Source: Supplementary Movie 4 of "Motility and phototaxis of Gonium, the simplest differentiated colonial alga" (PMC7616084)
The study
The authors combine tracking of freely swimming colonies, flow measurements around colonies held on micropipettes, theory and simulations to ask how Gonium pectorale, a flat colony of usually 16 cells with two flagella each, moves and whether and how light affects its swimming.

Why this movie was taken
It belongs to the free-swimming light experiments. Many colonies (dark objects on a pale background) swim in a sealed chamber between two glass slides on an inverted microscope, lit by red light from above that is not expected to steer them. Two blue LEDs face each other on the left and right sides of the chamber and are switched on alternately, for about 20 s each, twice in a row. The blue bar at one edge of the frame presumably marks the side of the lit LED (the paper does not explain it). Single panel, no fluorescent marker, no genetic treatment. No clock is printed and the frame interval and light intensity are not given. The scale bar is labelled 50 µm, but this looks inconsistent with the colony size in the paper (body radius about 20 µm), so treat it with caution. The view is a two-dimensional projection.

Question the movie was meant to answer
Does the side from which blue light comes affect how colonies swim, and if so, how?

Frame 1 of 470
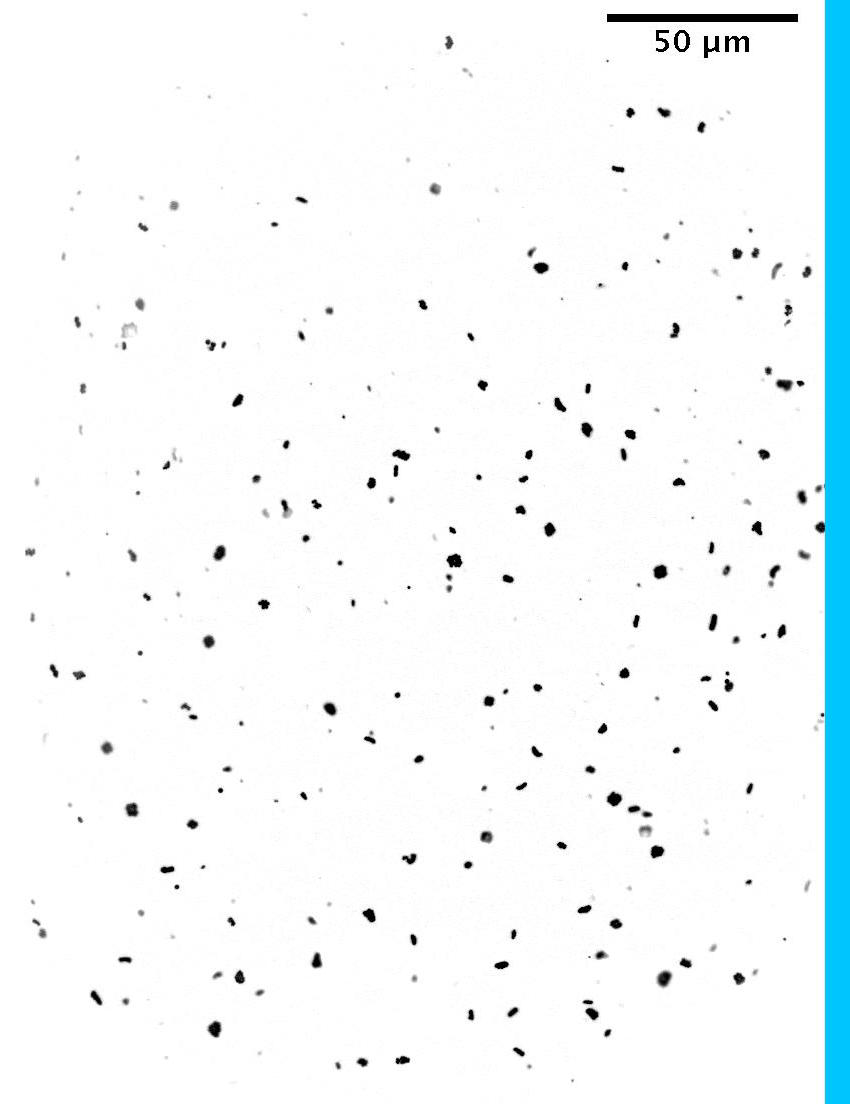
Each dark object is probably a *Gonium* colony, typically a flat plate of 16 cells with four in the centre and twelve around the rim, each bearing two flagella. From other work, the rim flagella both push the colony forward, roughly perpendicular to the plate, and spin it about that axis, while the central pairs mainly add thrust. With no nervous system, steering must come from each cell reacting to light. Its eyespot shades a blue-green-sensitive photoreceptor, so rotation makes the light signal rise and fall, and rim cells that briefly change their beat on the lit or shaded side would swing the colony round. Red light barely excites this receptor, so switching the blue LED from side to side tests whether colonies reorient.

Here the bar suggests that the right LED is on. Colonies are spread through the chamber, some as lobed plates seen face-on and others as short rods seen edge-on; paler ones probably lie at other depths, and the smallest specks may be small colonies, single cells or debris. The rods point many ways, so no common heading is obvious. The left and upper margins hold fewer dark colonies, but one frame cannot separate attraction to light from uneven loading or illumination, nor reveal swimming direction.

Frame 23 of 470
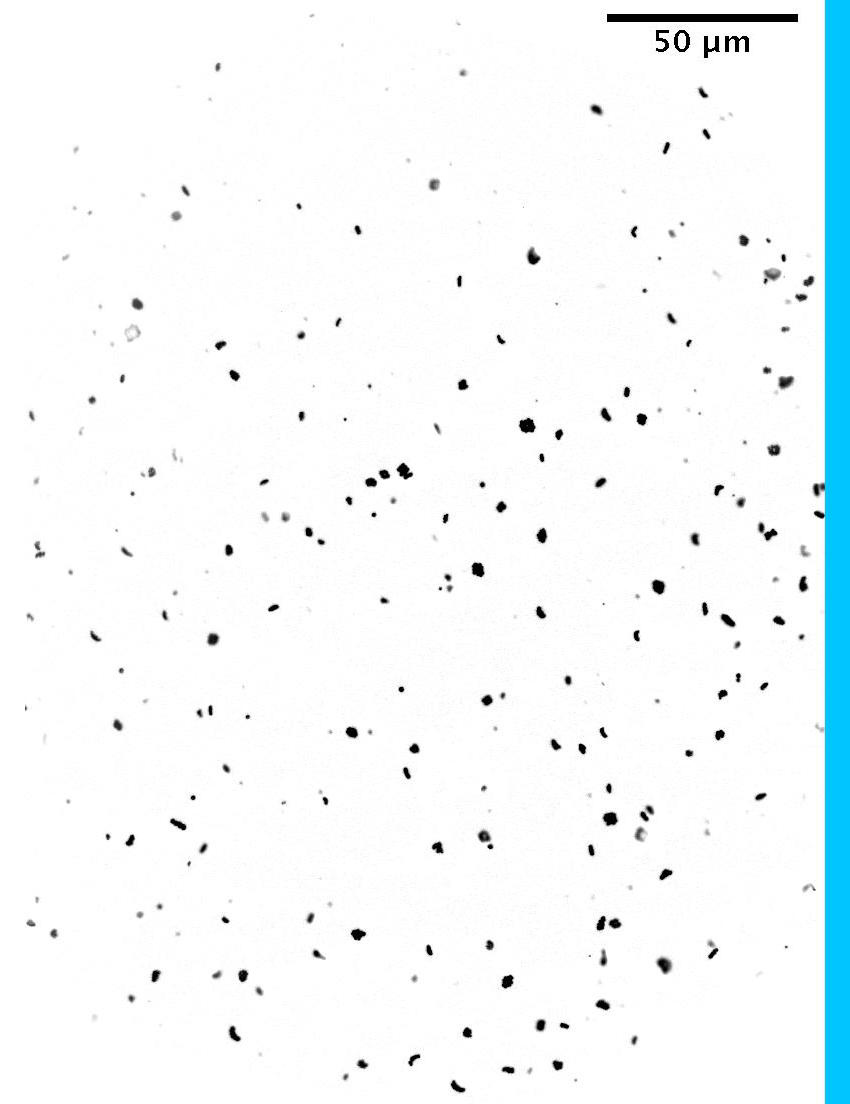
The colonies swing from mixed headings toward the lit right side, the first collective steering and probably positive phototaxis. For about seven frames the movers split almost evenly between leftward and rightward. Then one path after another bends, many in hooks or near U-turns, and by the end about six in ten colonies travel right and fewer than one in ten left. They start from different headings and bend to either side to reach the same one, so a bulk current is a poor explanation. Because the curving begins together, the right LED may have come on at about the start, though no dark period is shown. The stretch is probably only a few seconds long.

Many also wobble as they go: one colony right of centre turns from edge-on to nearly face-on and back while creeping rightward, and a large lobed plate near the centre passes through an edge-on view before facing us again. Spin about the plate's own axis would not alter this profile, so the axis itself must be tilting, as expected if uneven thrust among the flagella makes the path helical.

A few colonies that stay face-on hardly travel, perhaps because they are swimming along the viewing direction, pressing against the glass or stuck to it.

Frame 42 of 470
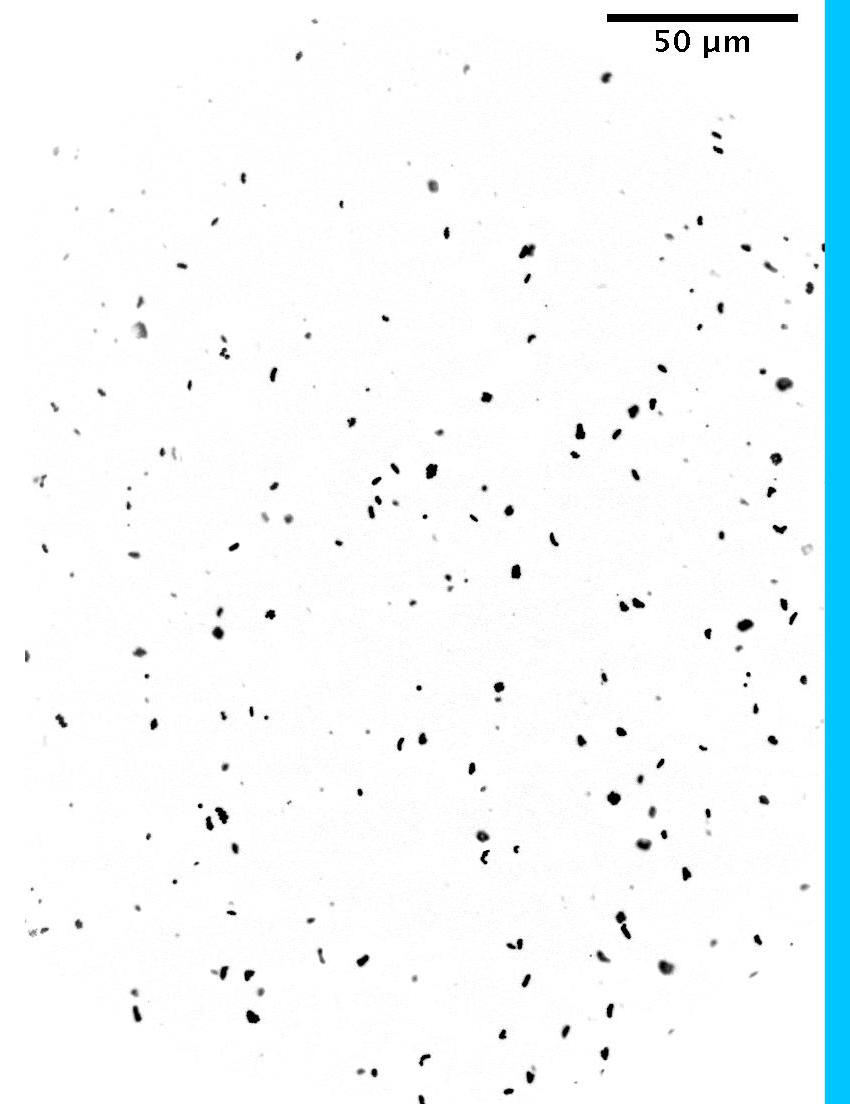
The colonies keep lining up toward the lit right side, so the steering that began in the previous stretch strengthens: about seven in ten now move right, very few left, and the average approach speed rises by roughly half. This is probably positive phototaxis. Through the centre of the chamber most dark colonies shift rightward, some by only a fraction of a body width and others by several, though at least one edges left. Nearby pale specks barely move, which argues against a bulk current, unless they are stuck to the glass.

The large plate just above centre hints at how a colony turns. It starts nearly face-on and slow, then tilts edge-on and advances right faster, as expected if thrust acts perpendicular to the plate and the axis swings into the viewing plane. Underneath, rim cells probably change their flagellar beat as rotation carries their eyespots through light and shade; no flagella are visible here.

The spread in progress may reflect different starting headings, wobble or light sensitivity. Only reversal with the opposite LED would show that light sets this direction.

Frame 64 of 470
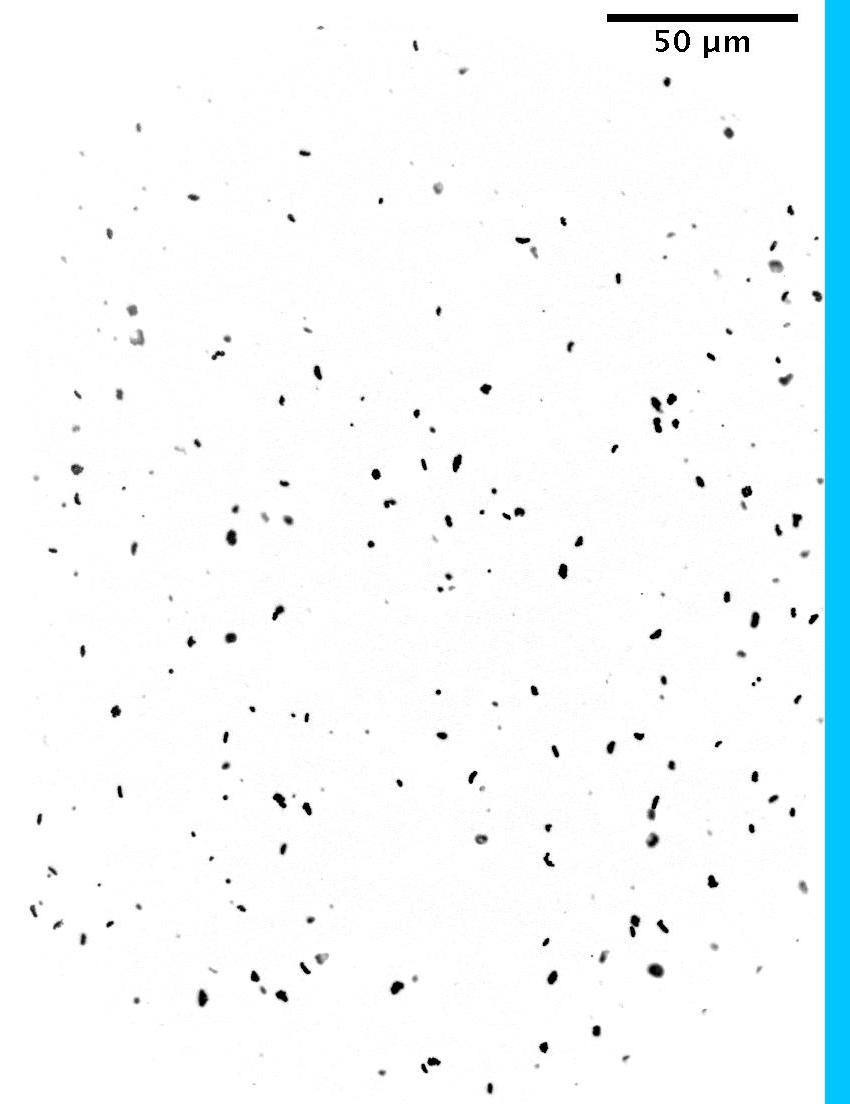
The rightward drift is now widespread, strengthening the case for positive phototaxis, although the LED has not switched. Colonies near the far left and lower margins advance as well as those in the centre, while pale objects beside them stay put, so a uniform current is unlikely. Once a colony's axis points at the light, its spinning rim cells probably receive nearly equal light through each turn, so no side is told to change its beat and the heading holds.

Speeds toward the light differ severalfold. Of two neighbours right of centre, one runs many body widths ahead while the other creeps, and faster colonies catch slower ones in the upper right, making a loose group without evidence of attraction. Size, wobble or motion in depth could explain this.

A large plate near the lit side stays almost in place while face-on, then tilts edge-on and starts edging rightward, again consistent with thrust perpendicular to the plate.

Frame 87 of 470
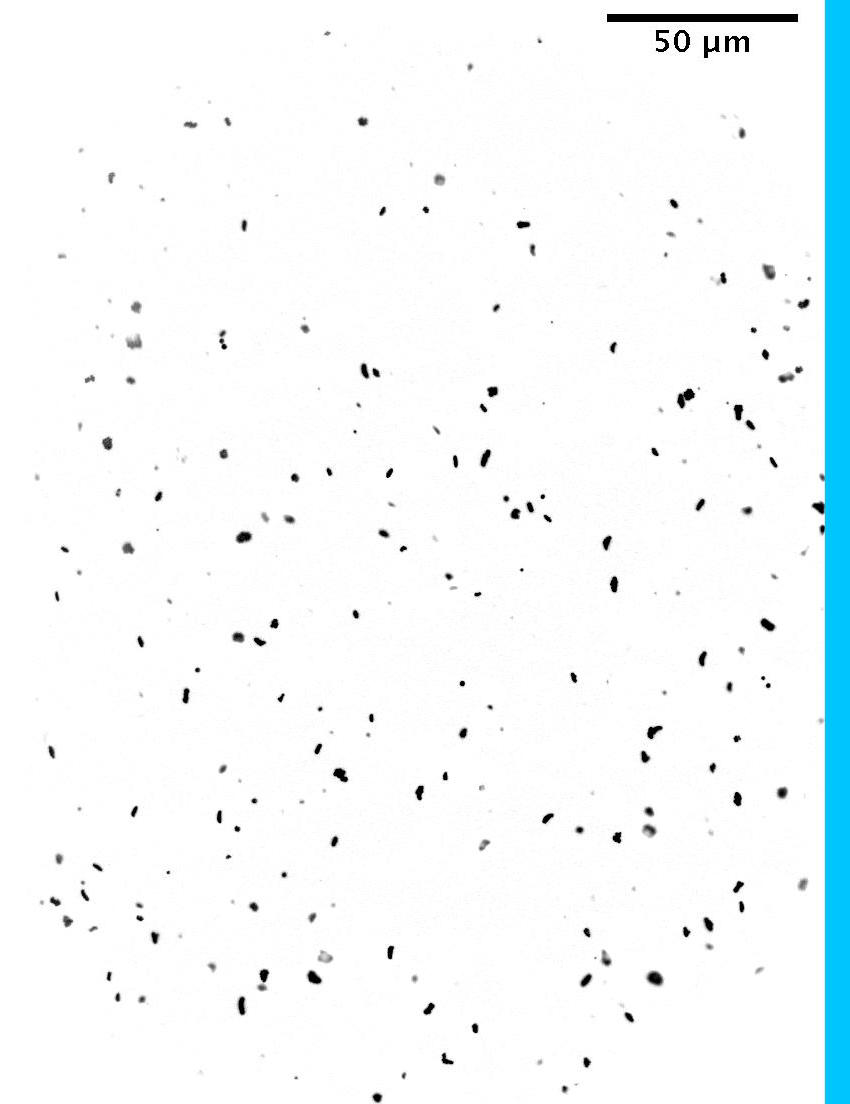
The colonies keep up their net swim toward the lit right side, and the heading still looks like positive phototaxis, though not every colony obeys it. Right of centre, one steadily swims left, away from the LED, passing a neighbour going right. Such opposite paths argue further against a current. The exception may be a colony that has not yet turned, has weak eyespot-to-flagella signalling, or is responding negatively.

The loose group in the upper right splits as two colonies run ahead and two advance slowly side by side, so the earlier clustering needs only unequal speeds, not attraction. In the centre, one of a pair likewise overtakes the other.

The large plate near the lit side turns from edge-on to face-on and back, gaining little ground. Its earlier tilt was therefore probably part of a recurring wobble rather than a completed turn toward light; uneven thrust may keep tipping its axis, wasting forward progress.

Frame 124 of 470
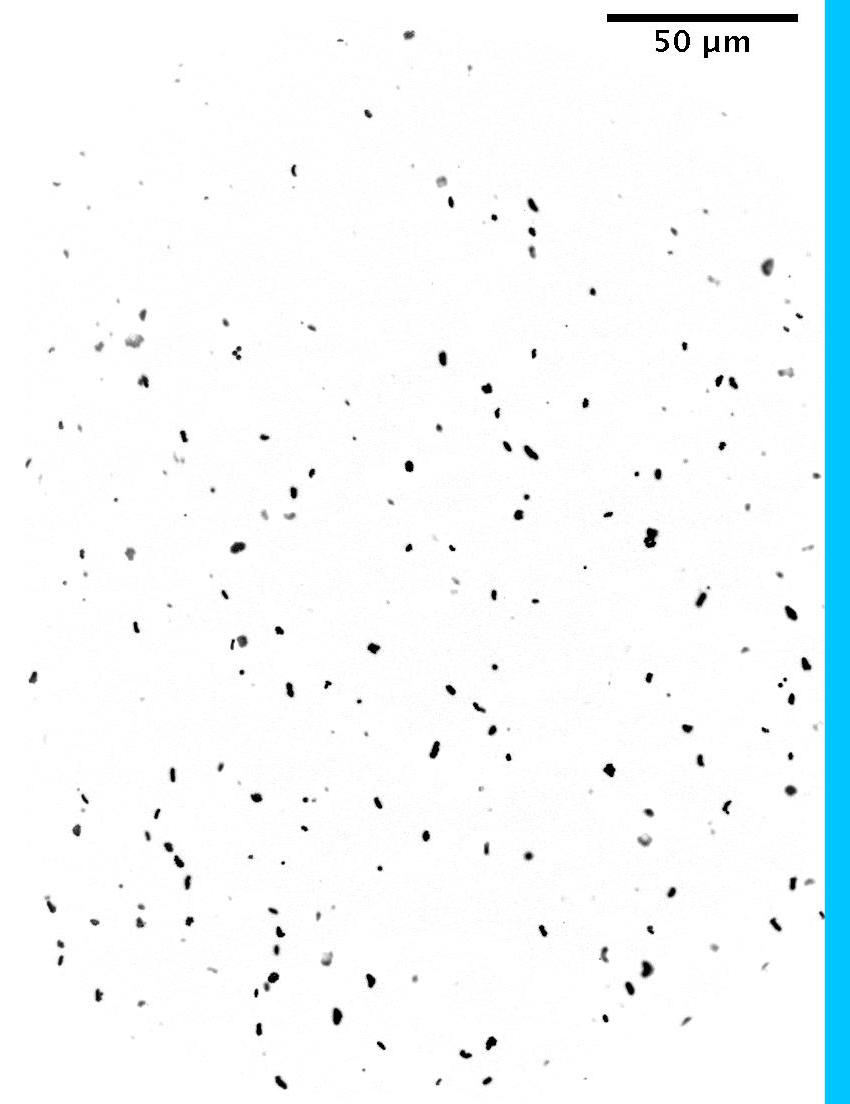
The colonies keep swimming toward the lit right side, and an encounter shows how swimmers with different headings interfere. Right of centre, a colony heading left, probably the exception noted earlier, meets a slow rightward swimmer. Both stop making clear headway and remain as one lobed mass. They may be pressed together by opposing thrust or have tangled flagella, but overlap at different depths could look the same. Just below, another plate keeps advancing right.

Contact need not hold colonies together. Farther down, two overlapping colonies separate within a few frames, one running ahead, and a slow pair in the upper right also opens into two, so unequal swimming rather than adhesion explains most groups.

Colonies from the lower left margin now advance as loose files, perhaps because they started together and share a heading. The large plate near the lit side still tips and creeps. With the LED unswitched, reversal remains untested.

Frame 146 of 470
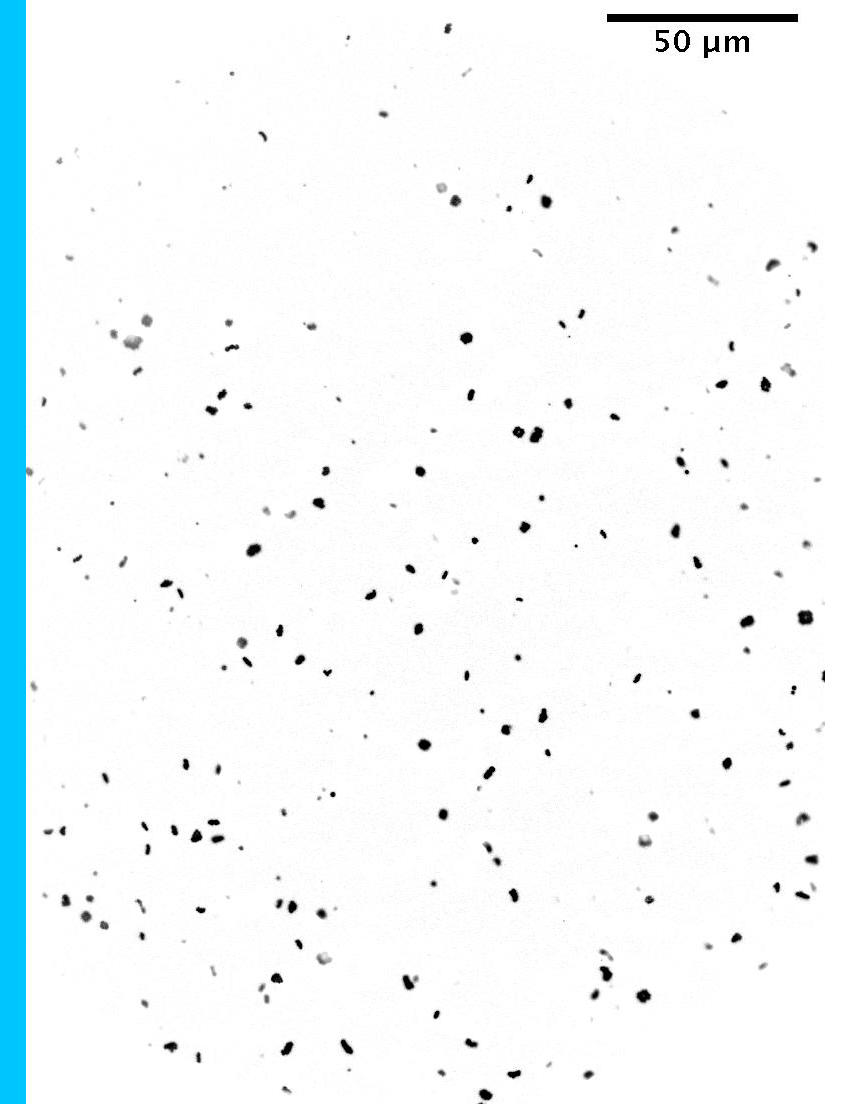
The colonies are beginning to reverse, so the side of the blue light does set their heading: this is positive phototaxis. The LED switches to the left early in this stretch. Most colonies I can follow coast rightward briefly, then slow. Several go on to make U-turns: a plate in the lower right passes from edge-on to face-on, curves and heads back left, as do others near the top and lower centre. If each LED stays lit for 20 s, the lag is probably a couple of seconds.

Two large plates near the right edge stall and turn face-on, suggesting their axes swing through depth. Light from directly behind would reach all rim cells almost evenly, so wobble probably supplies the asymmetry that starts the turn.

Response times differ: one lower-right colony keeps swimming right. The lobed mass noted earlier apparently separates into two colonies, so any entanglement was temporary.

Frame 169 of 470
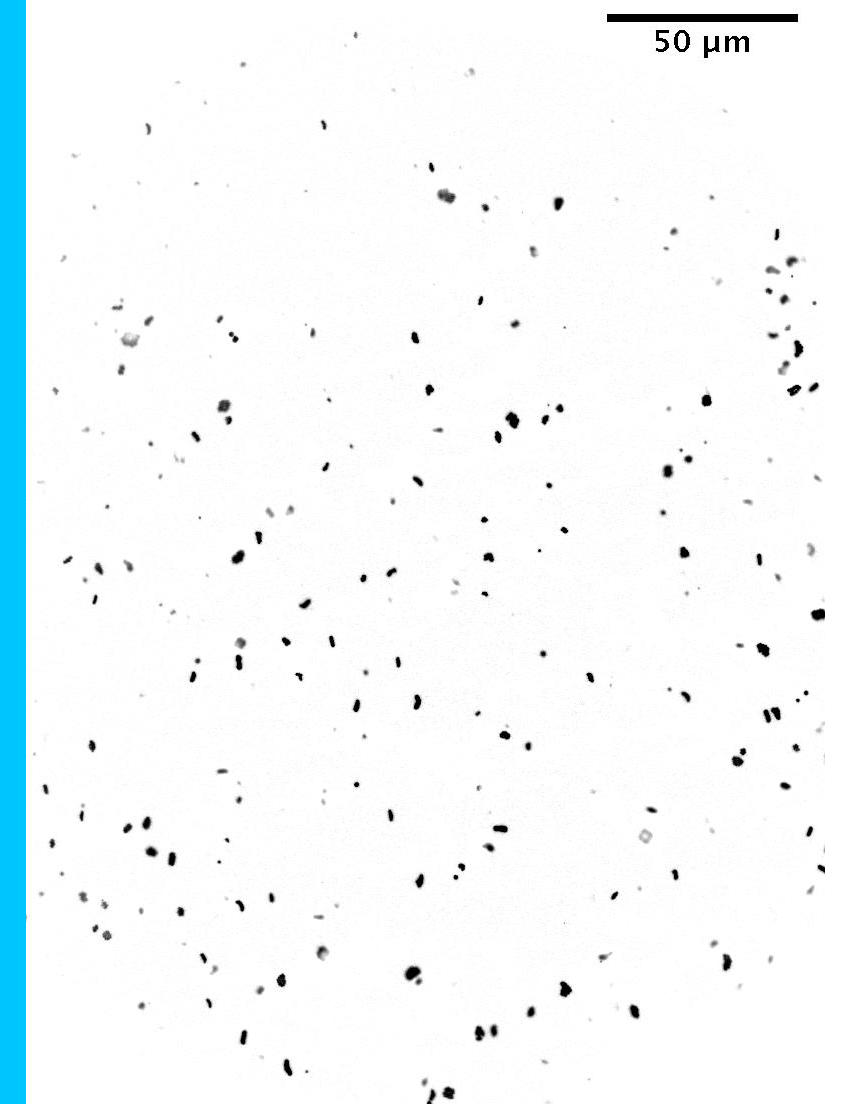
Most colonies have now reversed and swim as a population toward the newly lit left side, so the positive phototaxis inferred from the first U-turns now holds across the chamber: about two thirds travel left while one in ten still goes right. Many colonies in the centre advance left by roughly four to eight body widths, while pale objects beside them stay put, so a reversed current does not explain it.

Several plates narrow from nearly face-on to upright rods as they go. That puts their flat faces toward the LED and their axes along the light, as expected if lit and shaded rim cells beat unequally until the axis lines up. In early responders the turn probably needs only a spin or two, because it took about as long as one cycle of the sideways weave in straight runs, and that weave should follow the spin.

Not all have finished. A large plate left of centre barely moves at first, then tilts edge-on and starts leftward. Of the two large plates near the right edge, one only now begins to go left and the other drifts farther right; a plate low in the chamber stays in place, perhaps stuck. In the lower left, crowded colonies spread into a file, again suggesting unequal speeds rather than adhesion.

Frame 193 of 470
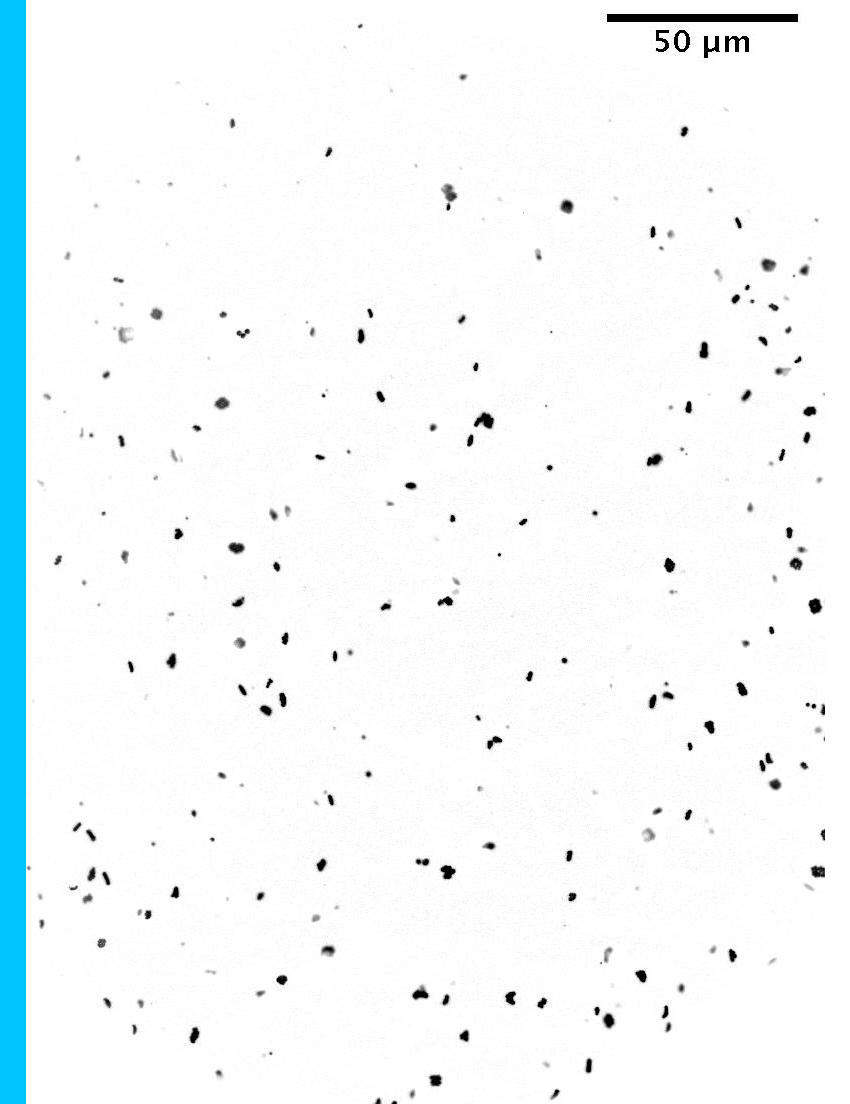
The colonies hold their leftward course toward the lit LED, so positive phototaxis is now sustained steering rather than a brief response to the switch. The crowd near the upper right edge loosens as its members fan out leftward, and other colonies re-enter from beyond the right side, probably ones that had swum out of view during the first illumination.

Pace differs widely, but size alone does not set it. Just right of centre, two small colonies gain on a large plate that gains little ground; one passes it and the other overlaps it. Yet in the upper right an equally large plate stays edge-on and covers between five and six body lengths leftward. The slow plate may be tilting, or lying against the glass, so that less of its thrust points toward the light.

Of the two large plates near the right edge, one narrows edge-on and heads left and down, while the other tilts edge-on, returns face-on and makes almost no net headway. Several face-on plates elsewhere also stay put, perhaps stuck or aimed along the viewing direction, where they would gain nothing visible.

